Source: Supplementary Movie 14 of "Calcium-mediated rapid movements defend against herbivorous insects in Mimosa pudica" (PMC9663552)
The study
The authors image cytosolic calcium and record surface potentials in leaves of the sensitive plant Mimosa pudica after touch, wounding or insect feeding, and use drugs and gene-edited plants to test what these signals and the leaf movements do.

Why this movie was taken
It is the control for a leaf treated with 50 mM EGTA, a calcium chelator. The transgenic leaf expresses the calcium sensor GCaMP6f (fluorescence rises with calcium; shown in pseudocolour). It lies upside down under a fluorescence stereomicroscope, with two recording electrodes on the rachilla (the axis bearing the leaflets), on the tip side of the wound. One leaflet is wounded (labelled white arrow). Left panel: the leaf, with a clock in seconds. Right panel: plot against time after wounding, with calcium (ΔF/F0, red, left axis) from regions 1 mm from the electrodes and surface potential (mV, blue, right axis). Images are 0.2 s apart, from 0.0 to 19.8 s. No scale bar is visible in the frames checked.

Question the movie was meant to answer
Do calcium and surface potential change along the rachilla after a leaflet is wounded, and if so when and where?

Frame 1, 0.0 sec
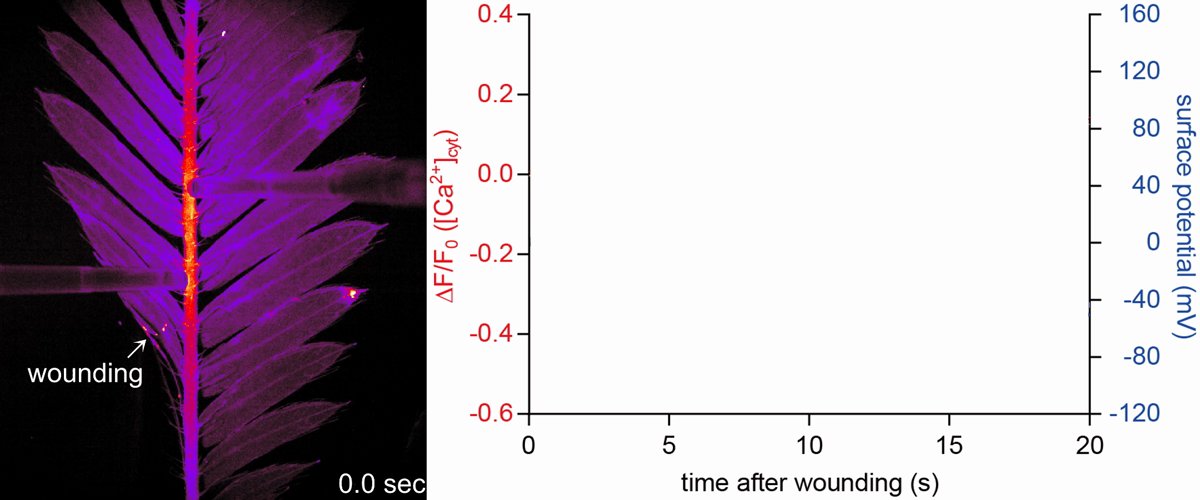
This Mimosa leaf is still at rest: its paired leaflets lie spread along the rachilla, and the calcium and potential traces have not begun. Each leaflet joins the rachilla through a tiny pulvinus, a motor organ too small to resolve here. From other work, wounding sends calcium and electrical signals through the vascular tissue. When they reach a pulvinus, its motor cells are thought to lose ions and then water, so the uneven change in turgor folds the leaflet.

The experiment asks whether damage to one leaflet raises cytosolic calcium along the rachilla, and whether the surface potential changes in step as the signal passes two electrodes on the tip side of the wound. As the control without EGTA, this leaf should show the response when calcium is not chelated.

GCaMP6f already shines more strongly in the rachilla than in the blades, most of all around the electrodes, but one frame cannot equate that with higher calcium; thicker tissue, sensor expression or uneven illumination probably contribute. Small bright spots at the wounded leaflet may mark damaged cells, yet no distinct calcium front has entered the rachilla. A spot at an opposite leaflet's tip, away from the marked wound, could be older damage or autofluorescence.

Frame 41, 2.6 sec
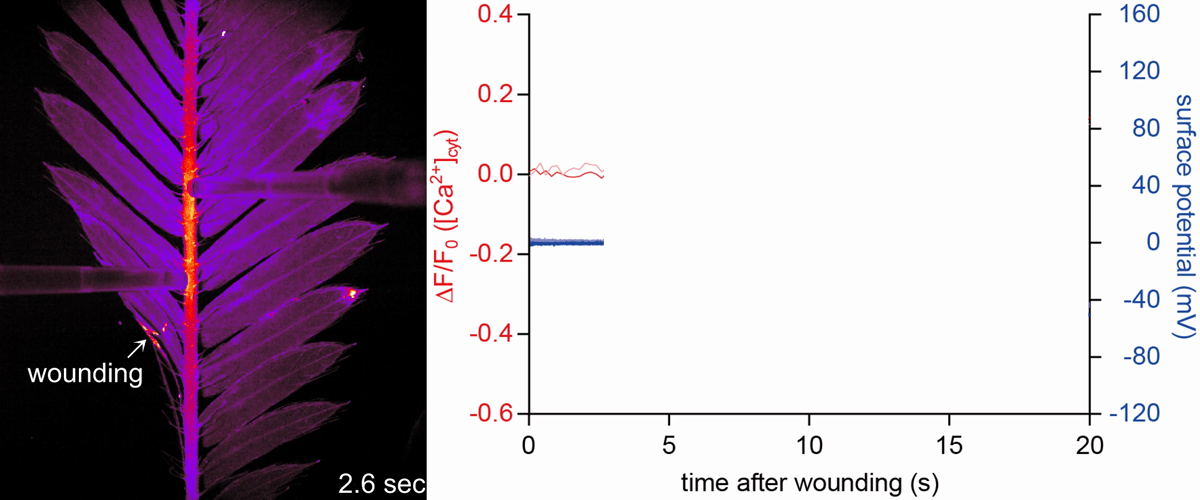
The wound response is still confined to the damaged leaflet. GCaMP6f brightens into a short streak at the cut, but most of that change comes within the first 0.2 s, as the cut is completed, and only a slow further spread follows. The abrupt part may be the cut edge opening or being uncovered as much as a calcium rise; the slow part probably includes calcium rising in cells beside the wound. Likely sources are calcium entering through damaged or depolarised membranes and channels opened by substances from broken cells, such as glutamate, which triggers wound calcium signals in Arabidopsis.

The rachilla has not yet responded at the recording sites: both calcium traces only flicker within about 0.03 of baseline, and both surface potentials stay near 0 mV. The leaflets remain open, which fits pulvini that have received no signal. The delay probably covers build-up at the wound and travel down the leaflet's vein to the rachilla.

The bright spot on the opposite leaflet's tip has not changed, which favours older damage or autofluorescence over a response to this wound.

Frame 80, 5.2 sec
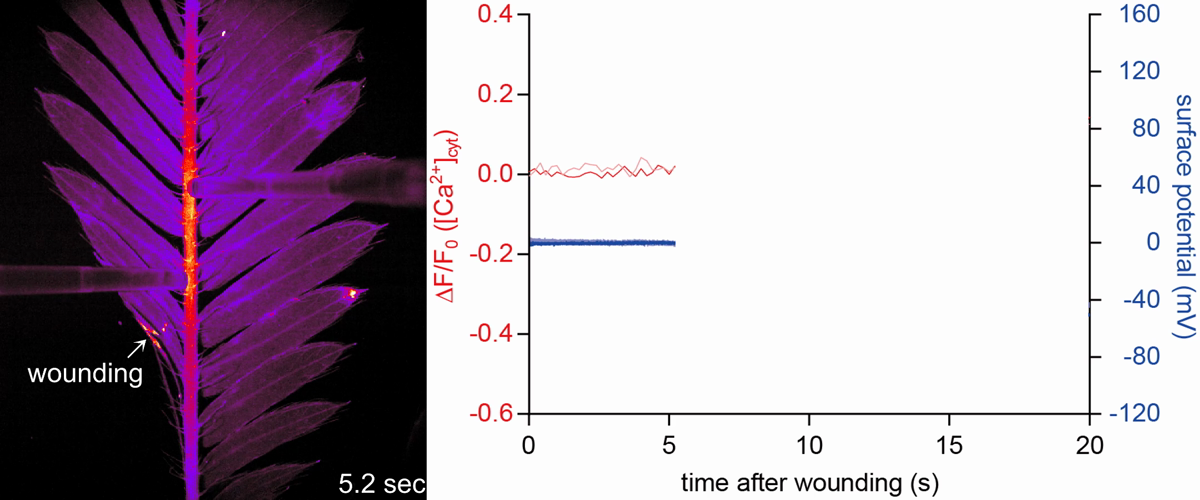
The rachilla is still at rest 5.2 s after wounding, and the response has not visibly left the damaged leaflet. The GCaMP6f streak at the cut persists without clearly spreading toward the leaflet base. At the recording sites, one calcium trace touches about 0.04 near 4 s and falls straight back, no more than flicker, while both surface potentials hold near 0 mV. With no depolarisation recorded, this blip gives no sign of a passing signal, and the leaflets stay open.

The silence suggests where the delay lies. In other work, electrical signals in Mimosa travel at millimetres to centimetres per second, so the short rachilla stretch to the nearer electrode should take little time to cross. The wait is therefore more probably in the wounded leaflet, where cells near its vein may not yet have reached the threshold for a propagating signal, or where the signal moves slowly through the blade. These frames cannot separate those two.

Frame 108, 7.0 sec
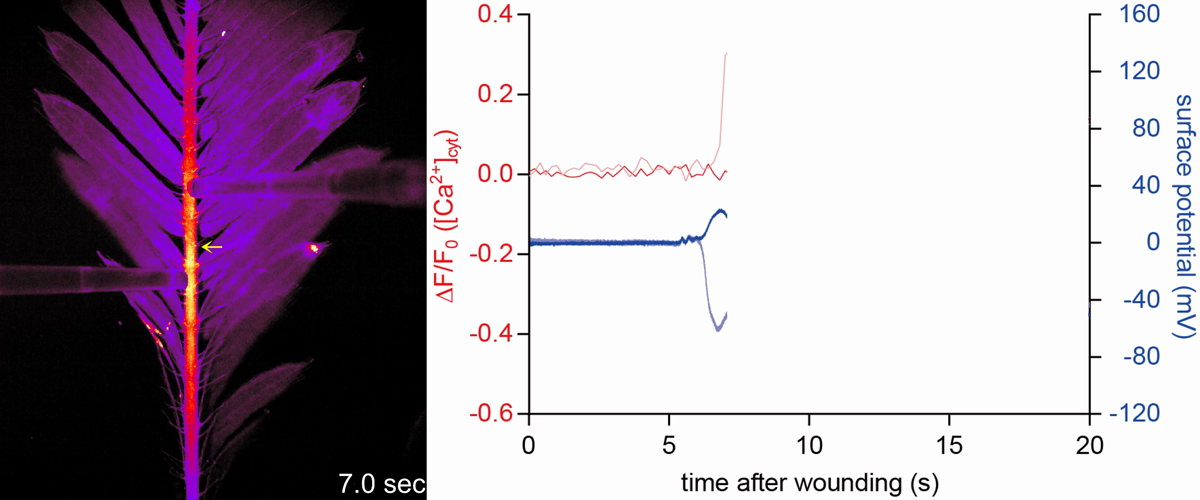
The signal has now escaped the wounded leaflet and is travelling along the rachilla. Near that leaflet's base, GCaMP6f starts to brighten at about 5.4 s; the calcium front then advances tipward, passing the nearer electrode around 6.6 s, and slows by about a third on the way. This is still far too quick for simple diffusion and suggests active relay from cell to cell. The fast start may reflect strong drive close to the wound, by current spread or by a wound substance carried in the xylem, which models also predict to slow with distance (PMC5601289). The quick transit supports placing most of the delay in the wounded leaflet.

Both sites first show small, simultaneous upward ripples of a few millivolts from 5.4 s, probably remote current or leaflet movement. The nearer site's potential then falls from about 6.2 s to -60 mV and is already recovering, consistent with depolarisation of underlying cells. Its calcium climbs later, to 0.3 by 7.0 s, but the offset recording region and sensor lag prevent ordering the two. The farther site's calcium is flat, so its +20 mV deflection is probably current drawn by the approaching active zone.

A leaflet opposite the wounded leaflet's base folds first, at 5.6 s, then its basal neighbour by 5.8 s and its tipward one by 6.0 s, as expected if the signal triggers each pulvinus on arrival. This order and the brightening of the rachilla basal to the wound show spread both ways.

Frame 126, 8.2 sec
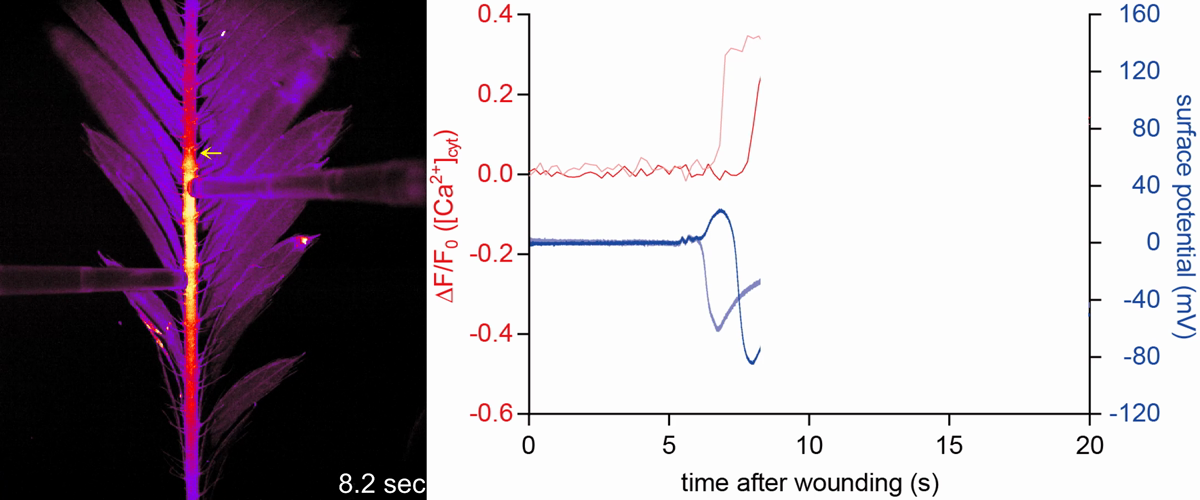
The propagating signal has now passed the farther electrode, so the rachilla cells relay calcium and electrical changes as a linked wave. The GCaMP6f front crosses that electrode near 7.8 s, moving at about two thirds of its speed around the nearer electrode, and calcium there climbs to about 0.24. Its surface potential swings from +23 mV to about -85 mV and is just turning back. The positive phase peaks just as the nearer site reaches its minimum, as expected if current flows toward the active zone there; the nearer site had no comparable positive phase, so coupling through a shared reference could also contribute. Both signals reach the second site about 1.2 s after the first, so they share a speed.

At this site the potential is already near -70 mV while the visible front is still short of the electrode. Depolarisation may therefore lead and open calcium channels, but sensor lag and electrical spread could give the same order.

At the nearer site, calcium holds near 0.34 while the potential recovers to about -28 mV, probably because calcium is cleared more slowly than the membrane repolarises. Leaflets farther tipward are folding as the front advances, consistent with successive pulvini being triggered.

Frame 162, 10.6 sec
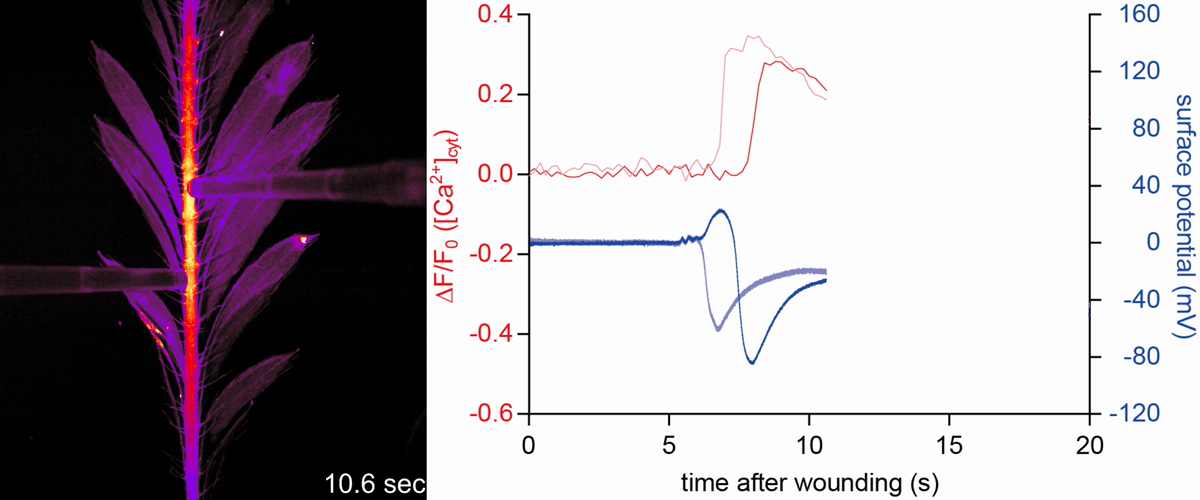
The rachilla keeps relaying the signal toward the tip while the cells behind the front begin to recover. The calcium front advances at an almost unchanged pace until it leaves the field soon after 10.2 s. Having gone well beyond the electrodes without slowing, it is better explained by regeneration along the axis than by a substance diffusing from the wound.

Calcium falls from a peak of 0.34 to about 0.19 at the nearer site and from 0.28 to 0.21 at the farther one, and the rachilla nearer the wound dims visibly. Pumps and exchangers are probably moving calcium out of the cytosol. Both potentials have turned back, but level off near -20 and -27 mV. Calcium is still raised, so a lasting partial depolarisation is possible, although electrode drift could also contribute.

Leaflets around the farther electrode finish most of their folding by about 9.4 s, while those nearer the tip continue, again in the order of the front's arrival. Folding thus outpaces calcium recovery.

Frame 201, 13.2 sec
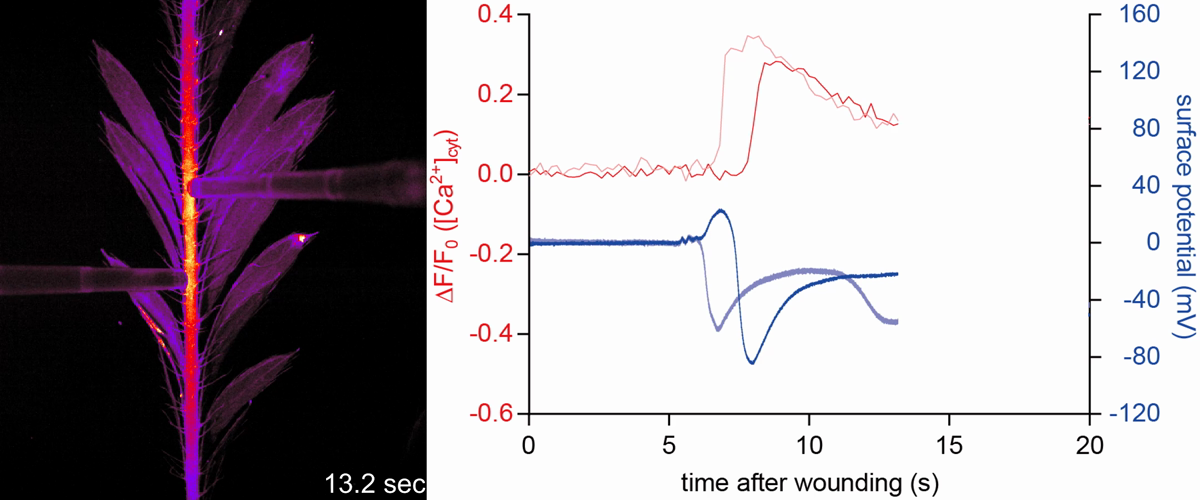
The nearer rachilla site undergoes a second electrical change as its calcium stops falling. Its surface potential had settled near -20 mV, but turns down at about 11 s and reaches about -55 mV by 13 s, taking some 2 s where the first fall took about 0.6 s. The farther site holds near -22 mV, so a shift in a shared reference is unlikely; a local change in electrode contact remains possible.

In other work, cutting a Mimosa leaf gives an action potential followed, after a delay, by a slower variation potential (PMC10198565), linked to pressure or chemicals from the wound. A slower second depolarisation nearer the wound would fit, but its spread is not yet shown.

Calcium drops to about 0.13 at both sites, but GCaMP6f in the rachilla from the wounded leaflet to the nearer electrode stops dimming at about 12 s, while farther tipward it keeps dimming. Clearance there has either run its course or is being offset by new calcium entry during the second depolarisation; no clear new rise is visible yet. The leaflets stay folded, as expected if pulvinar motor cells regain turgor far more slowly than calcium is cleared.

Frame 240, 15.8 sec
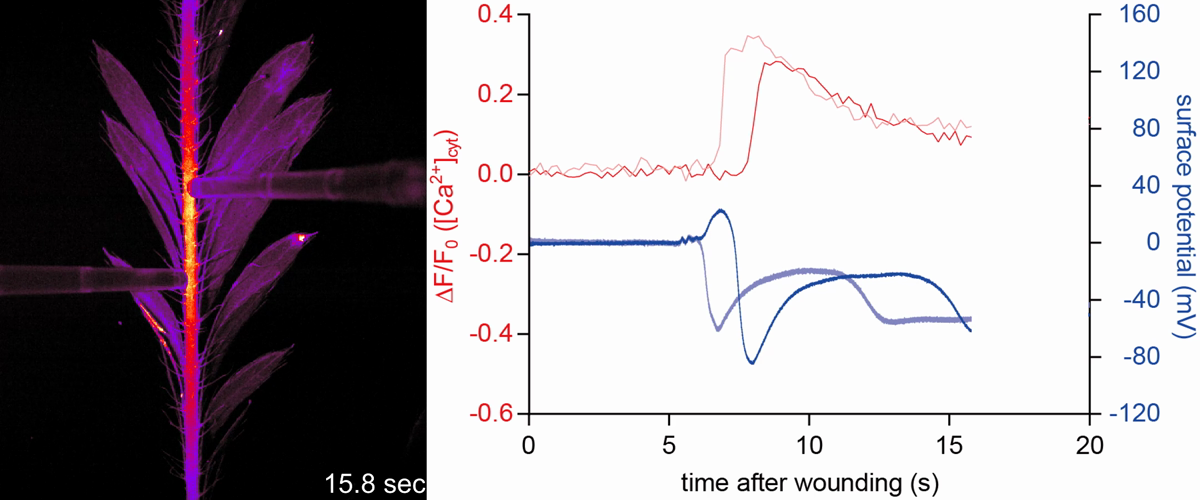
A second, slower signal is now travelling tipward along the rachilla, and it is electrical and calcium-linked together. The farther site's potential holds near -22 mV until about 13.5 s, then slides to about -60 mV and is still falling, while the nearer site stays near -54 mV. The second falls are about 3 s apart, against about 1.2 s for the first wave. The gap between first and second falls also lengthens with distance, which argues against a fixed local after-phase or an electrode fault.

GCaMP6f shows a faint second front at the same slow pace. Dimming gives way to slow rebrightening between the electrodes at about 13 to 14 s, at the farther electrode near 15 s and just beyond it by 15.8 s, about a third of the first front's speed over this stretch. The farther recording region dips to about 0.08 near 15.4 s, while the nearer site holds near 0.12, its decline already halted. Calcium entry is probably renewed, weakly, as each stretch depolarises again. This fits the slow variation potential suggested earlier, carried perhaps by chemicals or pressure from the wound.

Most leaflets stay folded and still, so any further effect on their pulvini is hidden. The damaged leaflet turns slowly inward, which probably explains why its cut edge looks longer and brighter.

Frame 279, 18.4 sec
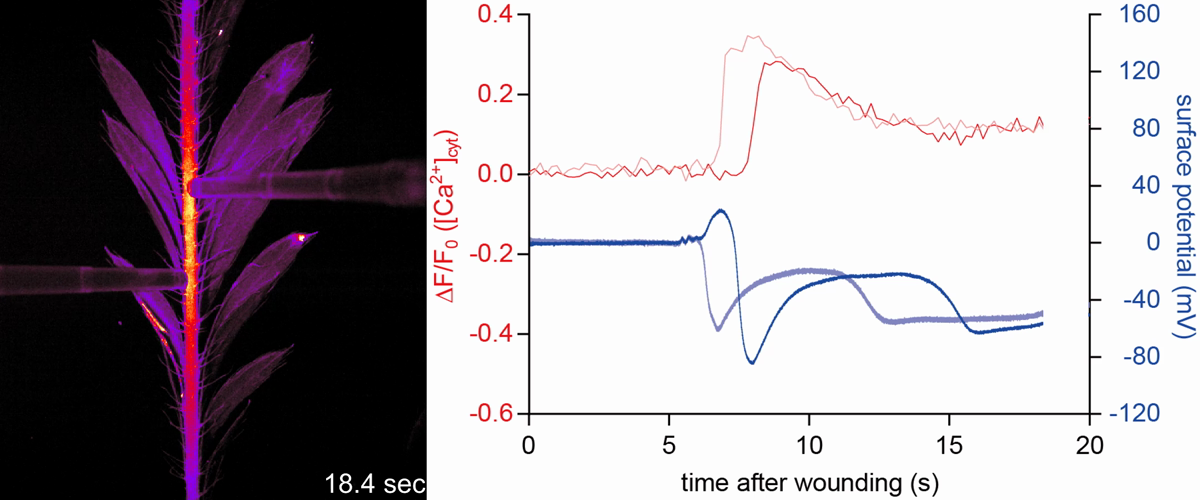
The rachilla cells have entered a prolonged electrical state while the second calcium front moves on toward the tip. The farther site's second fall bottoms at about -63 mV near 16.2 s, then recovers only to about -57 mV by 18.4 s, whereas after the first wave it regained some 50 mV in 2 s. The nearer site creeps from -54 to about -49 mV. Such slow recovery fits a variation potential, in which transient, calcium-dependent inactivation of the proton pump probably delays repolarisation (PMC7697462), better than a second action potential.

Beyond the farther electrode, GCaMP6f stops dimming and slowly rebrightens in order toward the tip, and by about 17.8 s the turn has gone nearly as far past that electrode as the two electrodes are apart. The farther site's calcium climbs from about 0.08 to 0.12 as this front passes, and both sites now hover near 0.12, still above rest. Renewed calcium entry as cells depolarise a second time is therefore a better explanation than slow clearance alone. Tissue movement is an unlikely cause, because the rachilla is nearly still while the change travels at the pace of the second potential fall. The leaflets stay folded.

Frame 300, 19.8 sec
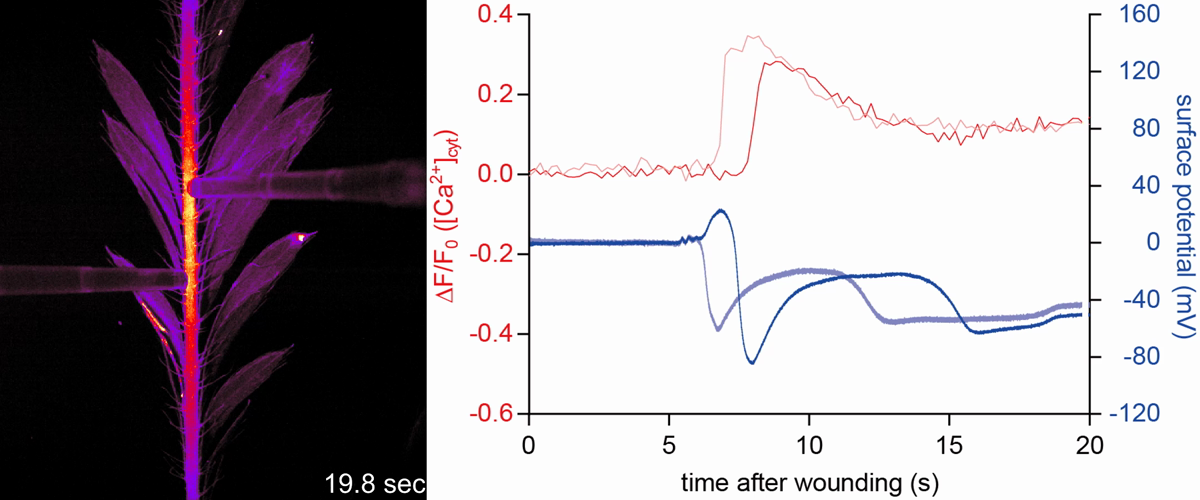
The rachilla stays in its prolonged depolarised state to the end of the recording. Both surface potentials rise by about 6 mV between roughly 18.2 and 19.2 s, then level off near -44 mV at the nearer site and -51 mV at the farther one. The rises are similar in size and have no visible lag, unlike the first and second falls, which reached the farther site about 1.2 and 3 s later. A shared source, such as a change at the reference electrode or a distant electrical event, is therefore more likely than local repolarisation or a third travelling wave. The last part of the slow recovery noted at 18.4 s probably belongs to this shared step.

Calcium stays near 0.13 at both sites, its slight rise within flicker. GCaMP6f shows no third front, but the faint second one is still reaching rachilla nearer the tip, where the last visible part has only just stopped dimming. Neither calcium nor potential has returned to rest, and the leaflets remain folded, so this interval shows no recovery of pulvinar turgor.

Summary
The rachilla relays a wound signal from one leaflet to the pulvini of others, in two waves. GCaMP6f brightens at the cut at once, yet the rachilla stays at rest beyond 5.2 s, so most of the delay probably lies in the damaged leaflet. From about 5.4 s, calcium rises in the rachilla near that leaflet's base. The front runs tipward, passing the electrodes near 6.6 and 7.8 s and leaving view soon after 10.2 s. Its speed roughly halves by 8 s and then holds, too fast for diffusion and consistent with regeneration. Surface potential falls at each site with a similar lag, as expected if the cells depolarise. Leaflets fold from 5.6 s, in order away from the wounded leaflet's base in both directions; from other work, pulvinar motor cells do this by losing ions and water. Calcium then declines from peaks of 0.34 and 0.28. Potentials partly recover, then fall again more slowly, from about 11 s at the nearer site and 13.5 s at the farther one, and a faint second calcium rise travels tipward with this fall. Neither signal returns to rest by 19.8 s, and the leaflets remain folded.

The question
Yes: both change along the rachilla, and the movie shows this clearly for one leaf. Neither site responds by 5.2 s. The nearer site's potential falls from about 6.2 s and its calcium rises from about 6.6 s; the farther site follows about 1.2 s later in both. The frames from 7.0 to 10.6 s show the front and traces together; basal brightening and folding show spread both ways. The answer is partial on order and cause: calcium regions lie 1 mm from the electrodes and the sensor lags, so which leads is unresolved. This movie alone cannot show that calcium is required. In the paired EGTA-treated leaf (Supplementary Movie 16), calcium and potential stay flat and the leaflets stay open for the same time, which supports a need for calcium, though that is one leaf and does not show which step EGTA blocks.

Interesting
A second, slower potential fall reaches the farther site about 3 s after the nearer one (13.2 and 15.8 s). GCaMP6f turns from dimming to rebrightening at the same pace, about a third of the first front's, so the late calcium level near 0.13 is probably a weak second calcium wave rather than slow clearance or movement. Another untreated leaf (Supplementary Movie 10) shows a clearer second calcium rise late in its second potential fall. It may be a variation potential, which follows the action potential after cutting in Mimosa (PMC10198565). Confidence is moderate to high that it travels, lower on its carrier. More electrodes, a longer recording, and a non-wounding touch or cold stimulus would test this.

The first calcium front starts fast and slows before settling. Stronger drive near the wound, or a wound substance in the xylem, could add to relay there. Confidence in the slowing is high, in its cause low. Wounding at several distances, or a cold stimulus without a wound, would separate these.

The farther site's potential first rises to about +23 mV while its calcium is flat, then reverses. It may be current drawn by the active zone at the nearer site, whose minimum it matches in time, and could help excite cells ahead. Confidence is low to moderate: the nearer site and the other untreated leaf show only a few millivolts, and a shared reference could contribute. Intracellular recording would show whether cells there hyperpolarise or already depolarise.

